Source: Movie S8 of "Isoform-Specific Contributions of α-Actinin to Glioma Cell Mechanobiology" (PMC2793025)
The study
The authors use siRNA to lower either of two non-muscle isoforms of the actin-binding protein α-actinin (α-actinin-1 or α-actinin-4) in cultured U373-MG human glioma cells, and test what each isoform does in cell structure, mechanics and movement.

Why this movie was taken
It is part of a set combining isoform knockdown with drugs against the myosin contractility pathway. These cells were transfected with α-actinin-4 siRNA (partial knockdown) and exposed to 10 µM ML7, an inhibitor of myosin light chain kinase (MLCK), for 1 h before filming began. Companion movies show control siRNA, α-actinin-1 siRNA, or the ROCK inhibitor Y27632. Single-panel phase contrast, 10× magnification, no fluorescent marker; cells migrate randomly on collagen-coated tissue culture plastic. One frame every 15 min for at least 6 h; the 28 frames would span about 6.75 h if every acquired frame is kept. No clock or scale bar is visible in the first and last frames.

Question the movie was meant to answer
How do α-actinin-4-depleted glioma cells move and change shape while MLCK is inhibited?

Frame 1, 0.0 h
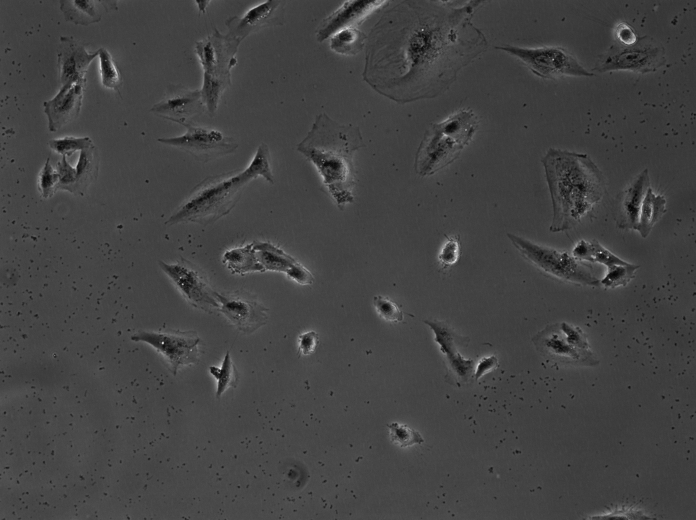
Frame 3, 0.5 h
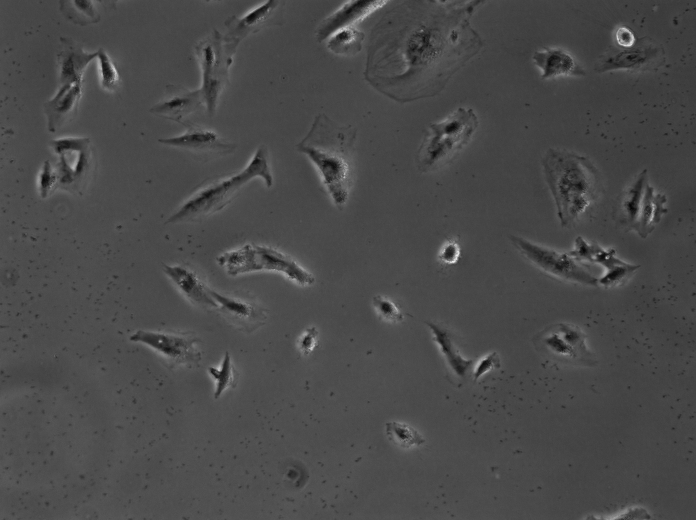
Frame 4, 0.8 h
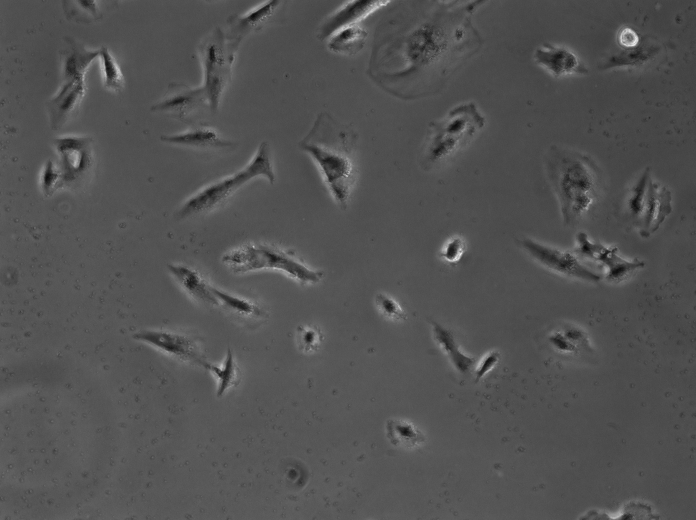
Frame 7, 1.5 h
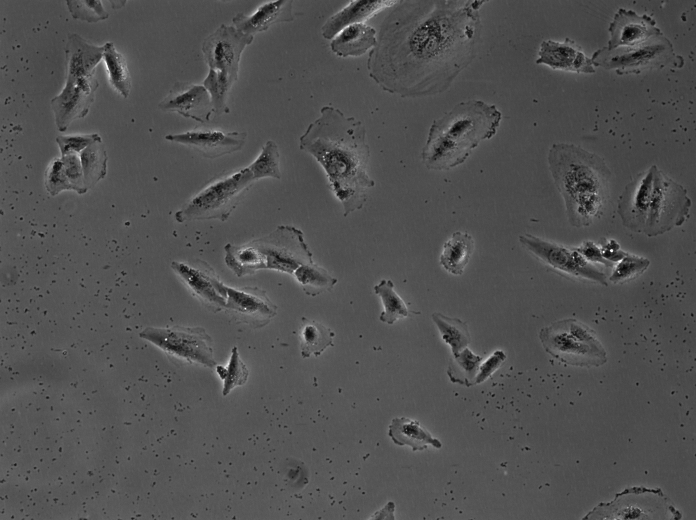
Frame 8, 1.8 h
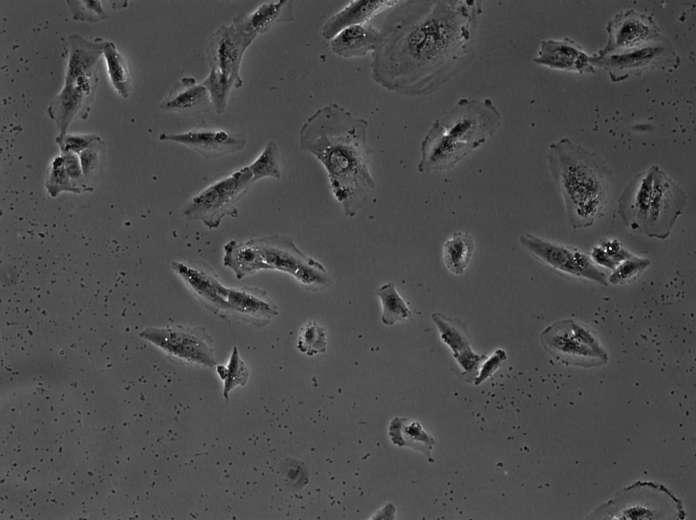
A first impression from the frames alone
A static giant cell loses its internal curved lines, then builds a ruffled rim and becomes the movie's furthest-moving cell. Seen: faint curved lines cross the flat lamella until about 1.8 h and have mostly gone by 2.0 h. A dark ruffled rim appears from 2.8-3.2 h. The broad fan then narrows into a smooth-sided tongue that advances beside the central cell until 6.8 h. The notes record the line loss and the advance separately; the new point is the order, with internal structure lost before the edge becomes active. Known: transverse arcs and stress fibres depend on myosin II and α-actinin crosslinking, and losing them can free the front. Inference: the cell may need to dismantle an inherited contractile array before it can polarise, so the slow arc loss, not drug entry, would set the delay. Crowding by spindle cells behind it could also drive the advance. This is one cell, and the lines could be folds.

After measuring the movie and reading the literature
Giant cell's line loss and advance are ordinary
One very large glioma cell loses faint internal lines before its front advances, but its edge starts ruffling while some lines are still present and soon after the field becomes active, so the lines do not appear to hold back its start.

Stated first: the test that would settle the mechanism, timing line loss against edge onset in many labelled cells, cannot be run on this movie. What follows is one giant cell.

This very large, flat glioma cell begins with faint curved lines in its thin skirt and ends as a tongue that has travelled down and left. The first reader proposed that it had to clear an old contractile array before its edge could wake.

The lines are present early and absent later. Frames 1-2 are matched in focus with 14-18, and line strength falls from 42-54 to 13-24. The moment of loss is less sure: one of two patches drops cleanly at frame 9, and heavy blur of frame 8 could mimic that drop. The brightest ridge may be a fold.

The claimed order holds only in part. Dark beads, the start of the ruffled rim, are on the left edge at frame 6 and form a clear row at frame 7 (1.5 h), while lower-right lines last through frame 8. This is by eye; the automatic rim measure missed it. Net advance does follow line loss: the edge drew in from 44.5 to about 40 px by frames 6-9, began to advance around frames 9-12, and ended near 100 px. The nucleus moved about 38-46 px, probably the furthest tracked.

A simpler source for the delay is that the field wakes together. Frames 1-2 are nearly identical; exposure, focus and position shift at frames 3-7; many cells, not counted, ruffle from frame 5. S9 has a similar history and wakes at frames 4-5, while S3 and S4 are active at once. I infer handling, drug or medium addition, or re-warming. Against this, Methods put the drug an hour earlier, frames 1-2 may be closer in time, boxed activity showed no clean common onset, and the giant cell lags many others by a frame or two.

The one other flat cell examined here lost its edge bundles by frame 5, yet stayed put and spread round. In S9 one flat cell's lines fade as its edge ruffles. S4's giant cell is already ruffled and cannot test the order. Neighbours may shape the later tongue.

Figure 5 plots only mean speeds. Bundle loss with ruffling and retraction under myosin inhibition is published (PMC3396643). What remains is a single-cell possibility about net advance.

A side result: posted files S6 and S9 are pixel-identical, so at least one is mislabelled and S9 is a weak control.

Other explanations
1. Line loss gates polarisation (reader's idea). For: edge drawn in while lines persist, advance at or after their loss; in frames 7-8 beads are mostly where lines are weak, so a local gate is not excluded. Against: beads at frame 6 with lines still on the left; the other flat cell lost bundles without migrating. About 0.12.
2. Crowding drives the advance. For: a neighbour closes on the nucleus from frame 12 and another cell arrives at upper right from frame 14 as the tongue narrows. Against: advance begins before contact is tight. Not tested by force or spacing. About 0.1 as main cause.
The remaining 0.18 is none of these.
About the lines themselves, separately: membrane folds rather than actin, about 0.4 for the brightest lines (relief-like bands at frames 6-8; phase contrast cannot decide). Pure focus artefact, about 0.05 (absent in matched frames 14-18).

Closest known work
PMC3396643 (opened at passages) is the nearest: blebbistatin in REF52 fibroblasts dissolves stress fibres, turns lamellipodia into ruffles and causes retraction. Same coupling; different inhibitor, cell and method. Left as new: only the within-cell order of line loss and net advance in one cell, with no mechanism shown. Abstracts only: PMC4714978, arcs fuse into contractile stress fibres under myosin tension; PMC2797395, myosin II isoforms with opposite effects on lamellipodium extension; PMC5206284, model of actin-myosin bistability between non-moving and polarised states; PMC5863766, front- or rear-driven start of migration. PMC2793025 (opened), mean speeds only. A 2015 paper on competing actin networks, recalled from memory, was not returned and is untested.

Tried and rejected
Automatic outer-edge detection by local texture failed after frame 12. A dark-ridge path worked for frames 1-9 and 23-28 but cut inside the cell in much of 10-22, so advance onset was read from polar views. Rim-depth numbers from both traces were not used: they showed no clear step at frames 6-7, where beads are plain by eye, and the median-based measure misses a rim on part of the edge. Boxed activity in 11 regions gave no clean onsets, because focus and drift dominate. The background patch in a check contained debris or cells and was not used as a noise floor. The debris-correlation check of registration was uninformative (0.12, and the region held a mark that looks fixed in the optics). One upper-left template track appears to have jumped cells.

